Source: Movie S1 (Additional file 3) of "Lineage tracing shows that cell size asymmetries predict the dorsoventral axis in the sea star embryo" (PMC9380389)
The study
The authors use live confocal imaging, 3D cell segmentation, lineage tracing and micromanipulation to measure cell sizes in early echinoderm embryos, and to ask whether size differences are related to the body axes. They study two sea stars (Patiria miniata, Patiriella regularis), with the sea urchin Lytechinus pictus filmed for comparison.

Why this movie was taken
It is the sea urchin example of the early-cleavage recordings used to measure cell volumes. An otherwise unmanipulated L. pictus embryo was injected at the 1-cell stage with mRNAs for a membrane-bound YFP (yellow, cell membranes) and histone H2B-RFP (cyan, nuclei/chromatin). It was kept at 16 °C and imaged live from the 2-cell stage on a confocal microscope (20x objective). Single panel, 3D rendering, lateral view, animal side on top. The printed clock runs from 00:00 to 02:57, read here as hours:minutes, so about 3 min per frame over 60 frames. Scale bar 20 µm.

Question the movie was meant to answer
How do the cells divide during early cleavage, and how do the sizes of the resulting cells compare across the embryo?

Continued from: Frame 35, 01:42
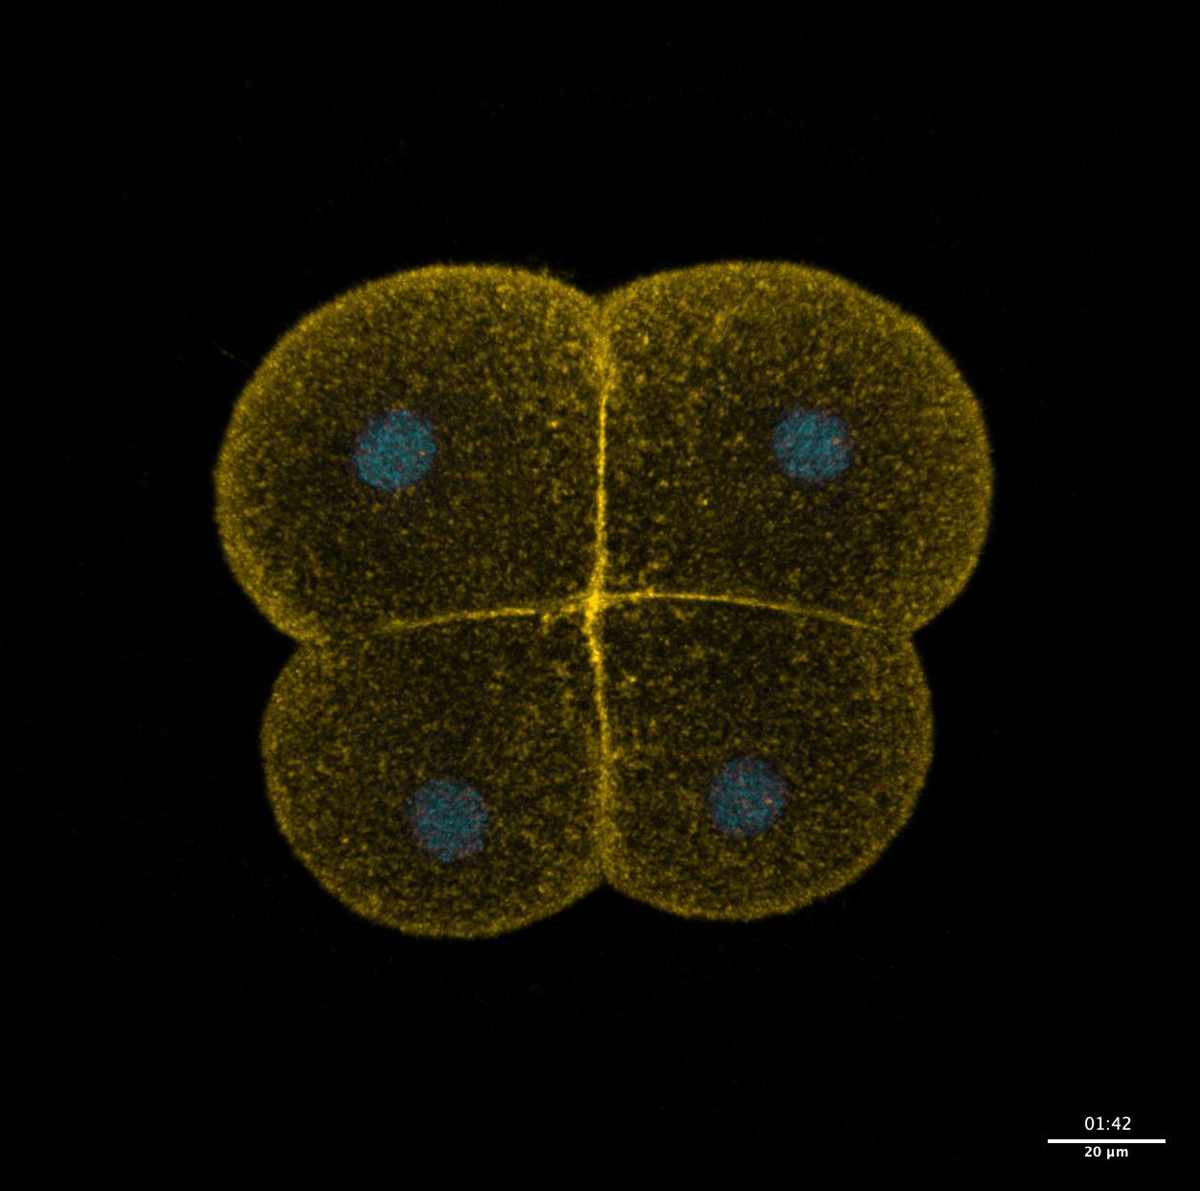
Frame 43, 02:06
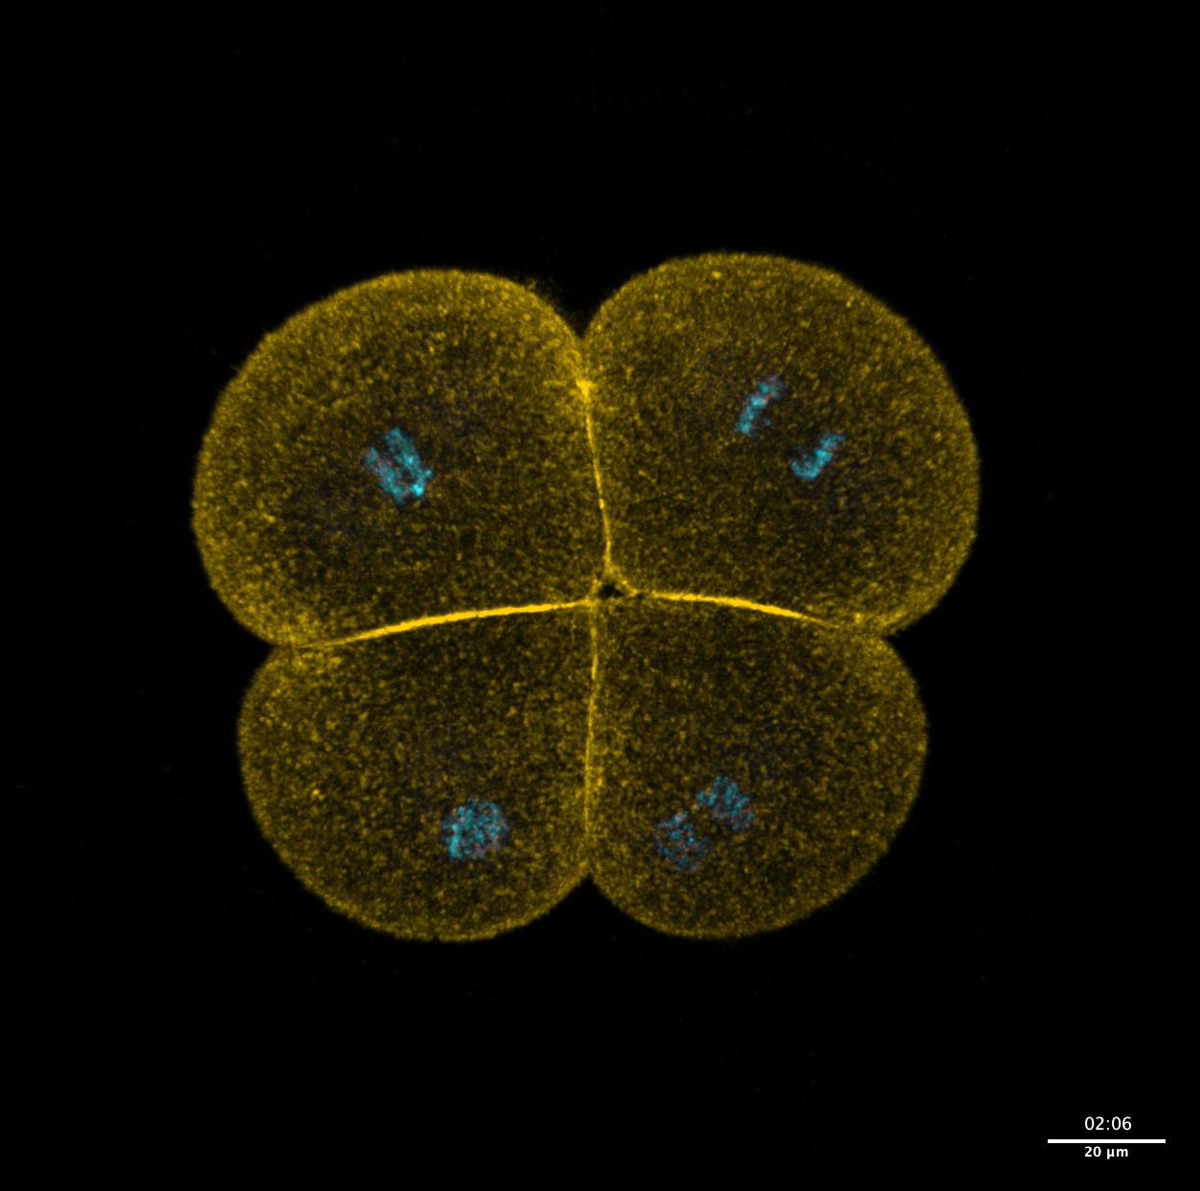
All four visible cells have entered fourth mitosis, with the right-hand animal and vegetal pair leading the left. H2B-RFP condenses by about 01:54 in the right pair and 01:57 in the left, and forms plates soon after. By 02:06 chromatids are about 13 µm apart in the leading animal cell and 10 µm in its vegetal neighbour. The lagging animal cell has just begun anaphase; the lagging vegetal cell is unresolved.

Both vegetal chromosome masses end up closer to the midline vegetal pole, at about 22 µm instead of 29 µm, but by different routes. The left one stays 8-9 µm vegetal of mid-height throughout. The right one first recentres to about 3 µm by 01:54-01:57, then returns to 8-9 µm by 02:06, and its plate and anaphase axis point obliquely at the pole. This favours active vegetal positioning over overshoot, and so unequal cleavage. In another sea urchin, vegetal nuclei likewise move toward the pole before one centrosome is anchored at the vegetal cortex, and both steps need AGS (PMC6706577); the same is probable here, though neither centrosomes nor AGS are labelled. Animal chromosomes remain near-central, predicting roughly equal daughters; their oblique axes may partly reflect viewing angle.

No furrow is visible yet. The cells round up, shortening the animal contact by about 8-10 µm and reopening a small central gap, probably through rising cortical tension.

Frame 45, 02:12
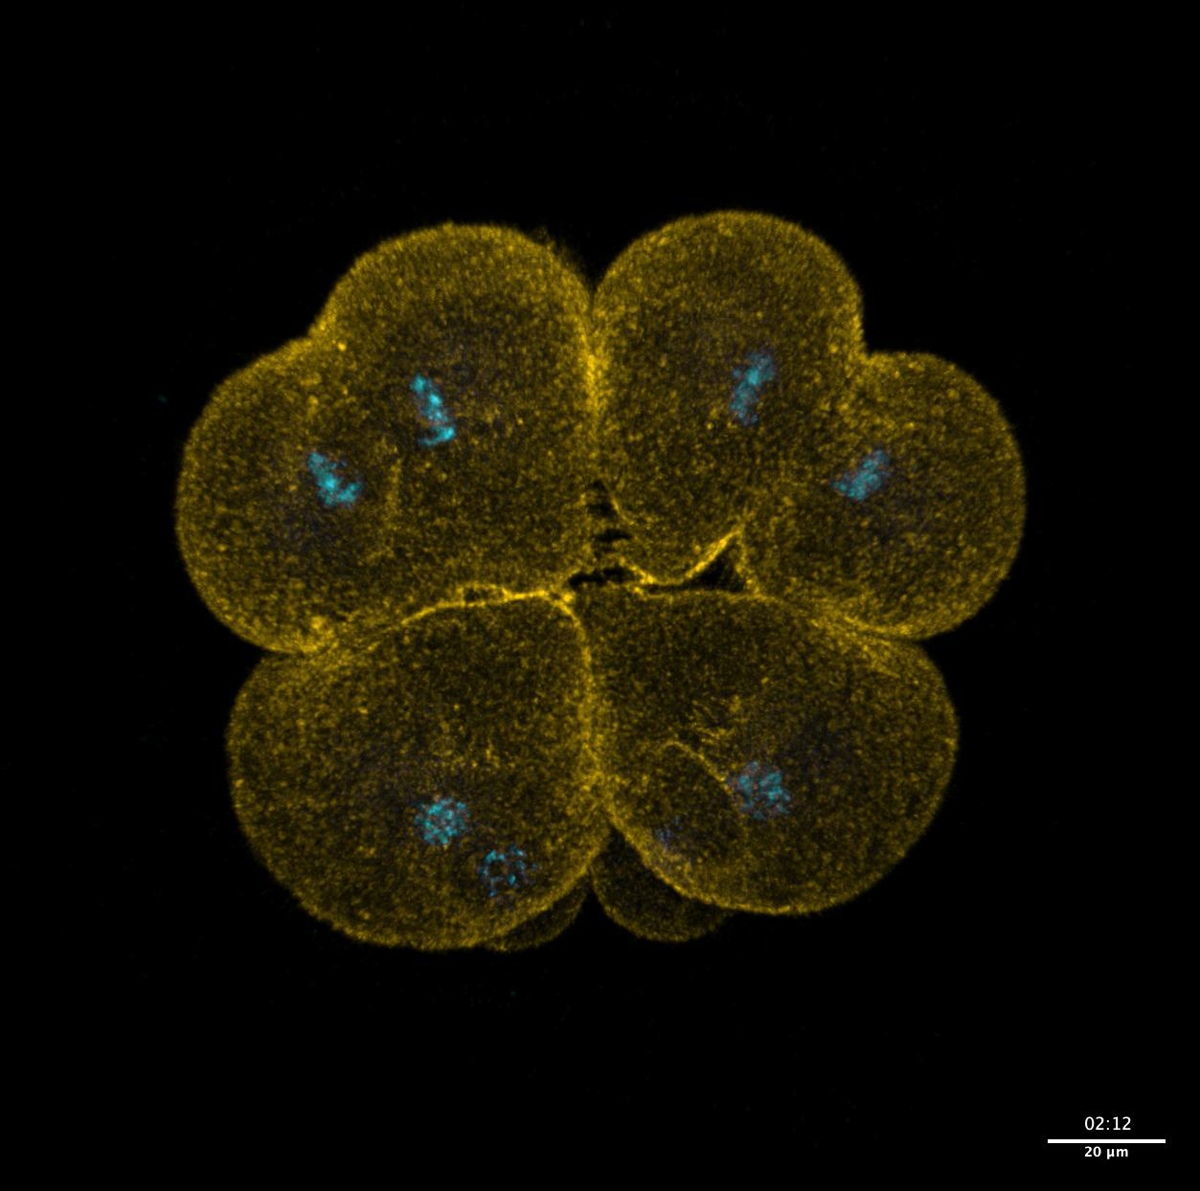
The fourth cleavage now separates animal and vegetal fates by size. In the animal half, chromatid sets separate to about 21 µm in the left cell and 25 µm in the right, while furrows cut between them. The right furrow starts as a shallow notch at 02:09 and is deep on both sides by 02:12. Its daughters look similar in width (about 45 µm), as expected for mesomeres.

In the right vegetal cell, a curved YFP-labelled boundary now lies between the sets. It joins with the dim bulge at the vegetal pole to outline a single profile about 23 µm wide and 35 µm long, with the polar chromatin at its centre: probably a forming micromere, mostly seen through the macromere in front of it. The remaining macromere is about 70 µm wide. The left vegetal cell lags, its sets only about 13 µm apart and no septum visible, but a smaller bulge beside its polar margin is probably its own micromere starting to form. These support the off-centre-spindle prediction, though cortical aster capture remains inferred.

Gaps widen between the animal cells and along the equator as furrowing cells round up. They may contribute to the blastocoel, but the earlier cleft closed again.

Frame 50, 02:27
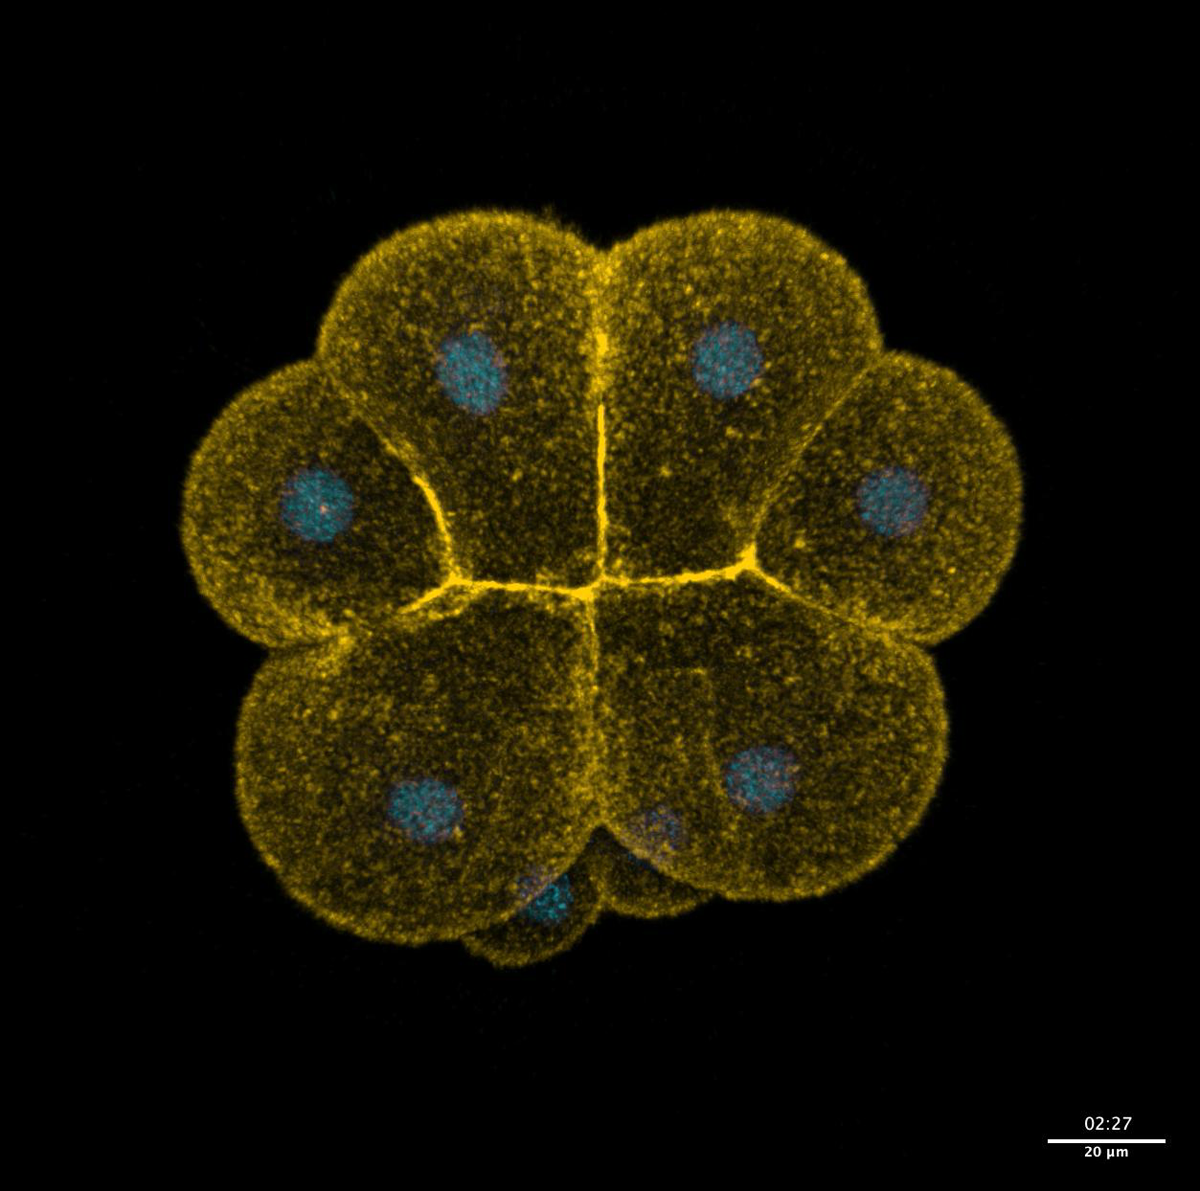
The embryo completes its unequal fourth cleavage and returns to interphase, with three cell sizes now visible: four mesomeres, two macromeres and two small micromeres at the vegetal pole. The lagging left animal cell finishes furrowing from about 02:15, and compact chromatin rounds into diffuse H2B-RFP nuclei by 02:18-02:24. Mesomere and macromere nuclei reach about 12-13 µm, while micromere nuclei look nearer 8-9 µm. Smaller cytoplasmic supply may limit them, as in other embryos, though macromeres partly hide them.

The polar chromatin of each visible vegetal cell can be followed from anaphase into the nucleus of the micromere below it, left into left and right into right. Each visible macromere has therefore probably budded its own micromere, tucked behind its polar shoulder; those of the hidden pair are not seen.

As cells leave mitosis, the contact between inner mesomeres lengthens from about 30 to 55 µm, and gaps between mesomeres and macromeres close by 02:24. Relaxing cortical tension and adhesion probably drive this, repeating the previous cycle and confirming these clefts as transient here. Macromere nuclei still lie about 6 µm vegetal of mid-height.

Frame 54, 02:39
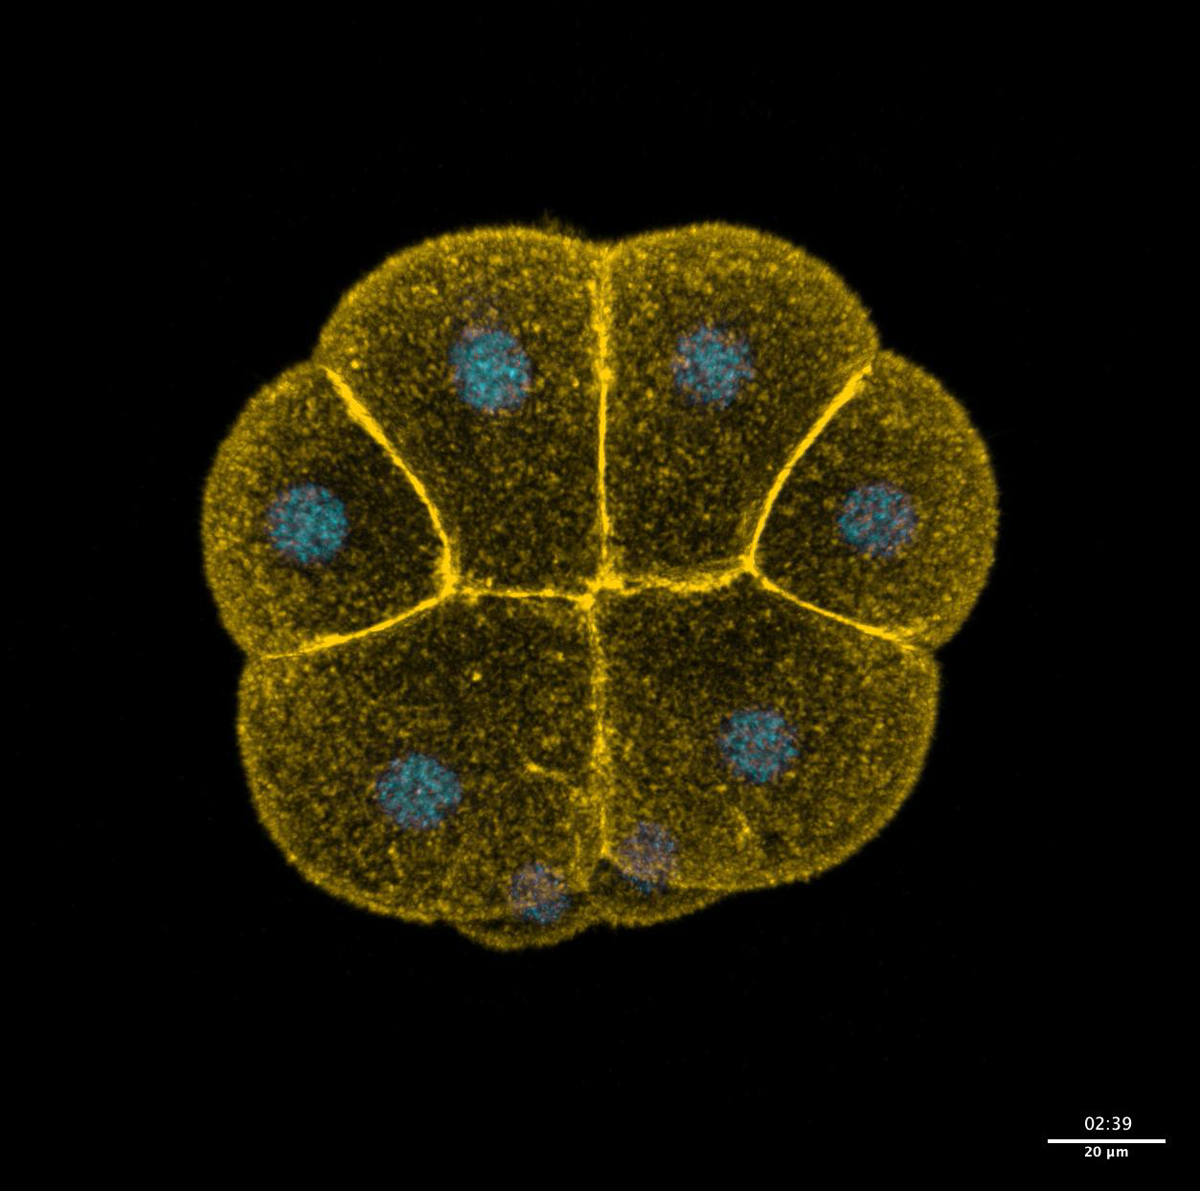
The embryo spends this interval in interphase after fourth cleavage and is probably now preparing for the next mitosis. Mesomere and macromere nuclei swell from about 12 to 13-14 µm, and by 02:36-02:39 their H2B-RFP turns from finely speckled to coarsely mottled, most clearly in the mesomeres. That fits chromatin beginning to condense, though no separate chromosomes or plates are visible. Micromere nuclei grow to only about 10 µm and show no clearer change.

The blastomeres compact: the embryo narrows by about 7 µm, from about 143 to 136 µm, and continuous YFP-labelled contacts now reach the outer notches. Micromeres flatten against the macromeres. Low interphase cortical tension plus adhesion probably drives this, as in earlier cycles.

Inner mesomere nuclei approach each other, from about 44 to 38 µm apart, as asters probably recentre them. Both macromere nuclei also move back toward mid-height, from about 6 µm vegetal of it to 2 µm in the right cell and 4 µm in the left. The vegetal offset set up before the unequal division is thus being released in the macromeres.

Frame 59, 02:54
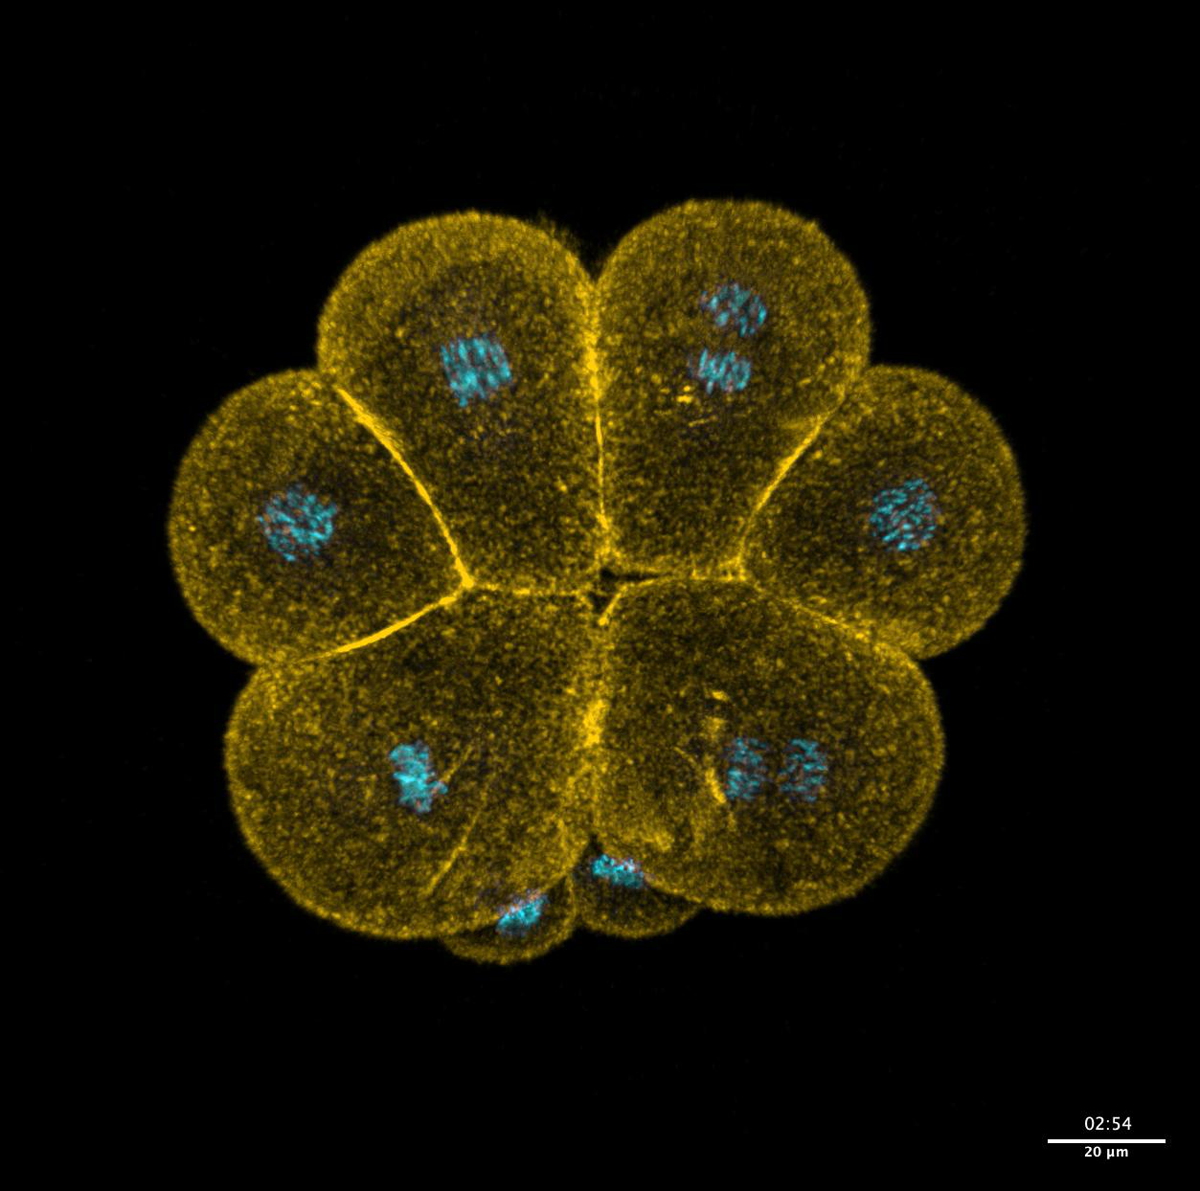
The embryo enters fifth mitosis with the micromeres lagging and the right side ahead of the left. Chromatin condenses in the right mesomeres and macromere by 02:42 and in the left ones by 02:45. The right micromere follows by about 02:48, and the left only by 02:54. Mesomeres and macromeres differ in size yet condense together on each side, so size alone does not set the order. Slower micromere cycles are known in other sea urchins; vegetal inheritance could contribute.

Spindle axes now differ between the visible cells. In projection, the right inner mesomere's chromatids separate by about 11 µm along the animal-vegetal axis; its left neighbour's banded chromatin suggests early anaphase. The right macromere's separate by 10 µm sideways, and its lagging neighbour holds an upright plate. Both macromeres have brought their chromosomes to within about 2 µm of mid-height, with spindles near mid-width, predicting side-by-side daughters of roughly similar size. The outer mesomeres show rounded chromatin patches, leaving their axes unclear. Micromeres are at or near metaphase, so unequal division there remains untested.

Cells round up again, widening the embryo from about 136 to 146 µm and reopening a small central cleft, probably through mitotic cortical tension. No new furrow is visible.

